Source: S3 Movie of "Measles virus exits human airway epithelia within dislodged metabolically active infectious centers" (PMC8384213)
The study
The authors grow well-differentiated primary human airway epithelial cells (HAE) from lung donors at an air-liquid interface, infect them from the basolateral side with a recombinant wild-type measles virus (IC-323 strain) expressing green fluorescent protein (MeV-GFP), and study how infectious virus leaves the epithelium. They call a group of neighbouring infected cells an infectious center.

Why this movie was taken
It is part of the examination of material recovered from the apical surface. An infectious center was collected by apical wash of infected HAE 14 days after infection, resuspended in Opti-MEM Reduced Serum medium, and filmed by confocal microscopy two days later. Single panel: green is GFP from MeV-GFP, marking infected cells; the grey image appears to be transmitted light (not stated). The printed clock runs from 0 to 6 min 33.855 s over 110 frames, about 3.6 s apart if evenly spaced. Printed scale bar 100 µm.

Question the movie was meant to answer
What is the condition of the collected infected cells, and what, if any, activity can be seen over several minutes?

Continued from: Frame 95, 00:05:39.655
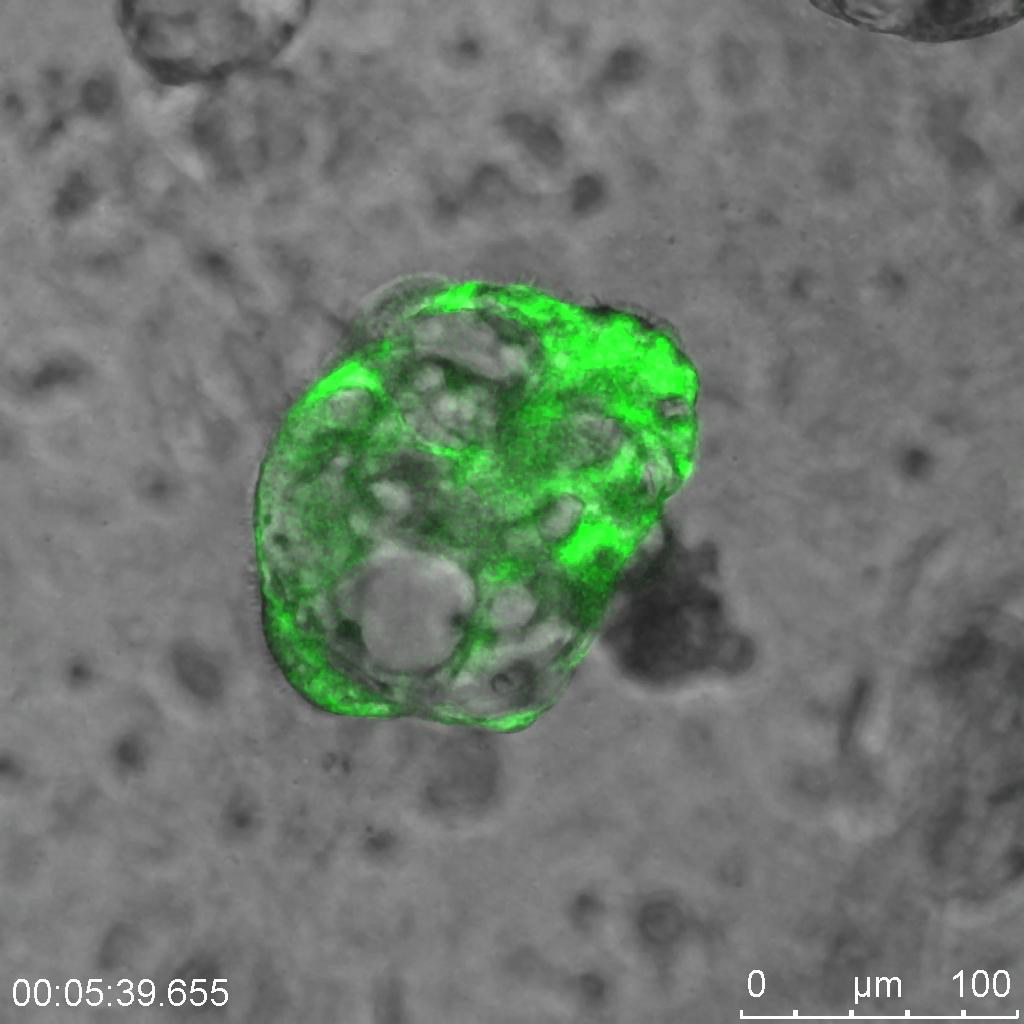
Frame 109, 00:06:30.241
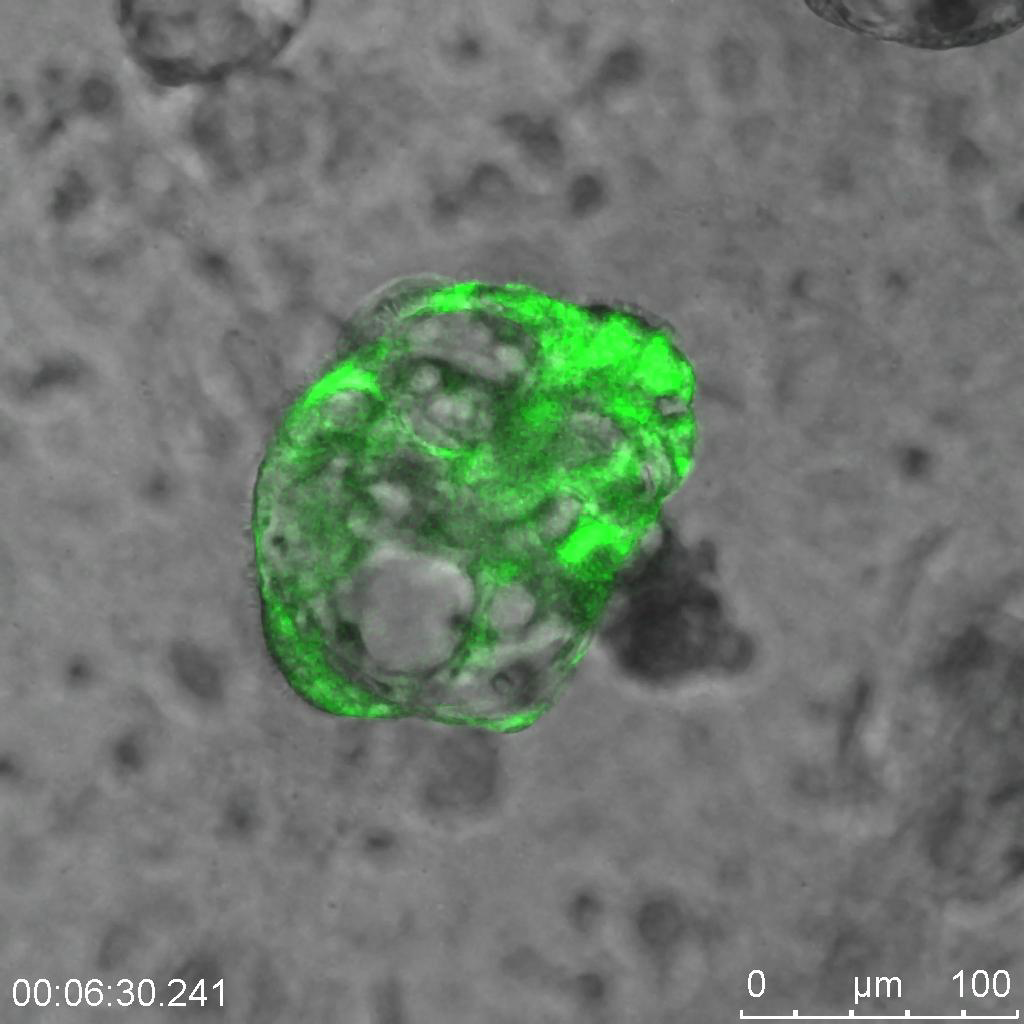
The infectious center remains intact and active at its surface as the movie nears its end, and it creeps a little farther in its old direction. The whole body turns by about half a degree and slides by about half a micrometre, so the largest space and the attached dark material hardly move while the GFP-bright edge on the far side shifts by about 1 µm. These small shifts fit one rigid movement, so no local contraction of the infected cells is needed. Hairs within the translucent cap and over the GFP-bright shoulder separate and blur again, and particles still stream away from that shoulder, consistent with cilia still beating.

A neighbouring body at the field's edge, with no GFP in its visible part, also shifts by about 3 µm, mostly after 6:05, while settled debris stays still. Its own cilia or local flow could have moved it.

Over six and a half minutes the infected cells keep their GFP and their contacts, with no visible lysis or shedding. Two days after collection, at least some cells therefore appear metabolically active, with membranes closed enough to retain cytosolic protein. GFP reports viral gene expression, so whether this body carries infectious virus needs a separate test.

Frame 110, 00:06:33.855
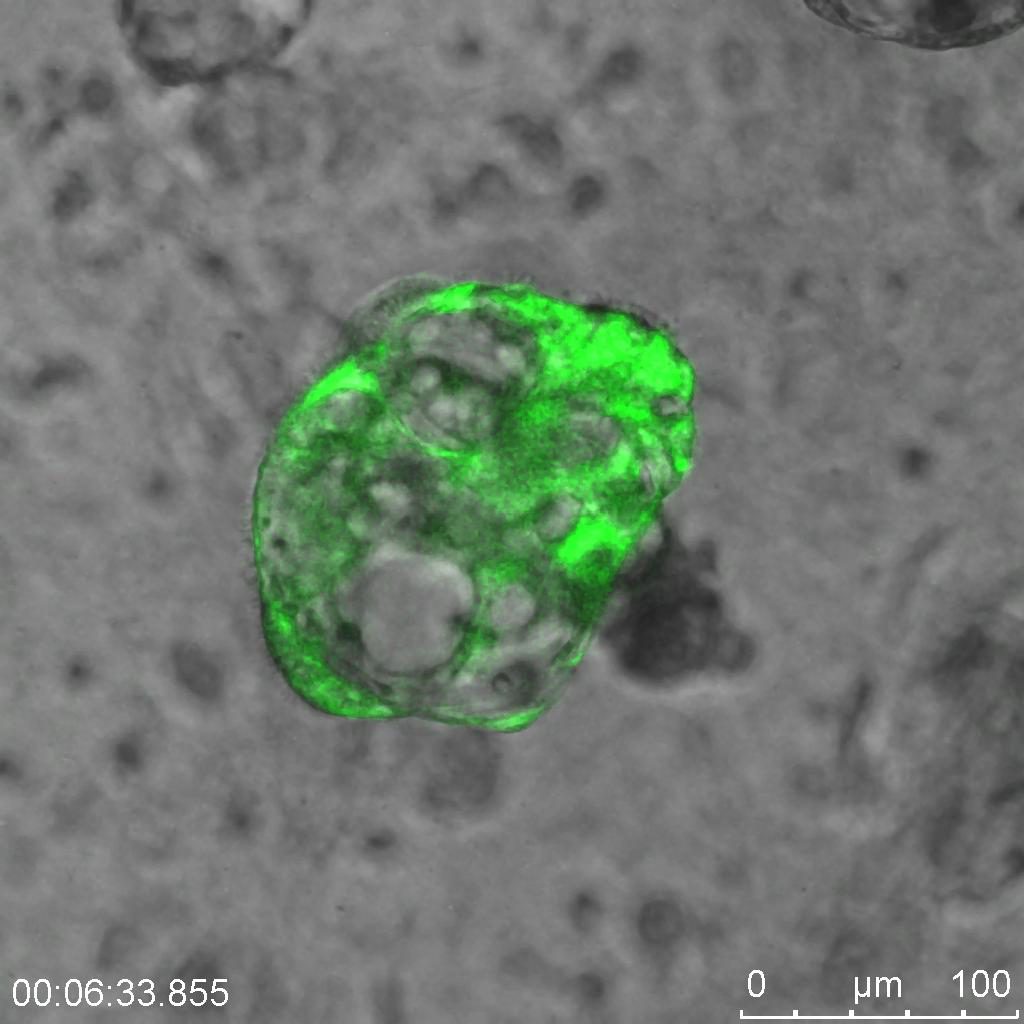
The infectious center ends the movie intact, with its cilia apparently still moving. Within one 3.6 s interval the hairs over the GFP-bright top edge change from a blurred margin to distinct short spikes and the translucent cap shifts its outline, while the largest space, its two particles and the attached dark material stay in place. Change concentrated in the fringe fits beating better than movement of the whole body, though a slight focus change could also sharpen the hairs.

Inside, the infected cells do not visibly change in this interval. Small differences in GFP texture and in the rounded profiles near the lower flank are no larger than those between other successive samples, so they show neither a sudden tilt nor a loss of GFP. No GFP appears outside and no cell separates.

The collected infected cells therefore remain joined and probably alive, but the movie does not show virus release or transfer.

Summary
Airway epithelium moves mucus with apical cilia, and its junctions bind the cells into a sheet. Measles virus is known to spread between joined neighbours, forming infectious centers. This one, two days after collection, remains a closed, rounded body about 160 µm across. Many of its cells contain GFP from viral gene expression, around GFP-free spaces. Its hair-like fringe and translucent cap change outline from 0:00 to 6:34, consistent with beating cilia sampled too slowly to resolve strokes. Small particles stream past it throughout at about 0.3 to 0.5 µm/s, curling away from a GFP-bright shoulder and sweeping around the pole beside the largest space, so the cilia probably still pump. The body holds its orientation until about 3:04, turns about 6° by 3:58 in uneven steps, then only creeps, by about another degree. Cells, internal spaces and attached dark material turn together, so mechanical connections hold. The flow hardly changes as the turn starts and stops, so a loosening and catching hold on the dish probably sets its timing; whether cilia or the stream supply the force is not shown. GFP shows no sustained loss or leakage, and no cell visibly leaves. Small internal changes probably reflect tilt or focus.

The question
The movie answers this partly. The collected infected cells remain joined and retain GFP from 0:00 to 6:34, so many membranes appear closed to cytosolic protein. Surface activity shows in the changing fringe and cap, notably at 1:41, 5:40 and the final 3.6 s interval, and in the steady curved flow, for example the clump carried along the body between 1:41 and 2:32. The turn is clear when 1:41 is compared with 3:58, and its stall when 3:58 is compared with 5:40. Beating cilia are the best explanation for the fringe and the flow and imply ATP production, so at least some cells are probably alive. The sampling cannot measure beating, no viability dye was used, and GFP cannot report infectious virus, release or transfer. Later work found high virus titers in detached infectious centers (PMC11852777).

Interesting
1. Cilia lie over GFP-bright cytoplasm (1:41, 5:40), and a persistent stream starts at the GFP-bright shoulder. Infected cells may keep working cilia despite strong viral expression. I am moderately sure, because an uninfected neighbour could overlap. High-speed imaging at 100 frames/s or more, with a membrane dye and live tubulin label, could assign beating to GFP-positive cells.

2. Cilia face outward while the interior holds GFP-free spaces, the largest about 45 µm wide. Nasal epithelial sheets are known to round up into spheroids with cilia outside and a partly fluid-filled lumen (PMC5364668), so this center may have resealed in the same way. The spaces may instead be swollen vacuoles, and the smaller ones uninfected cells. Outward cilia are fairly certain; the lumens are not. Resealing would be notable because infectious centers lose ZO-1 and E-cadherin while still in the sheet (PMC11852777). Z-stacks stained for ZO-1, acetylated tubulin and integrin, plus a dye-exclusion test, would distinguish these.

3. The center turns in steps although the flow beside it stays steady, and one neighbour without visible GFP shifts on a different schedule, mainly before 0:50 and after 6:05. Stick and slip on the dish would explain the steps, and freed centers might then be moved over tissue by their own cilia. I have low confidence, because the stream past one pole runs in the same sense as the turn, not against it as simple recoil would require. Tracer beads, a non-stick dish and a dynein inhibitor such as ciliobrevin, with fixed centers as controls, would test this.

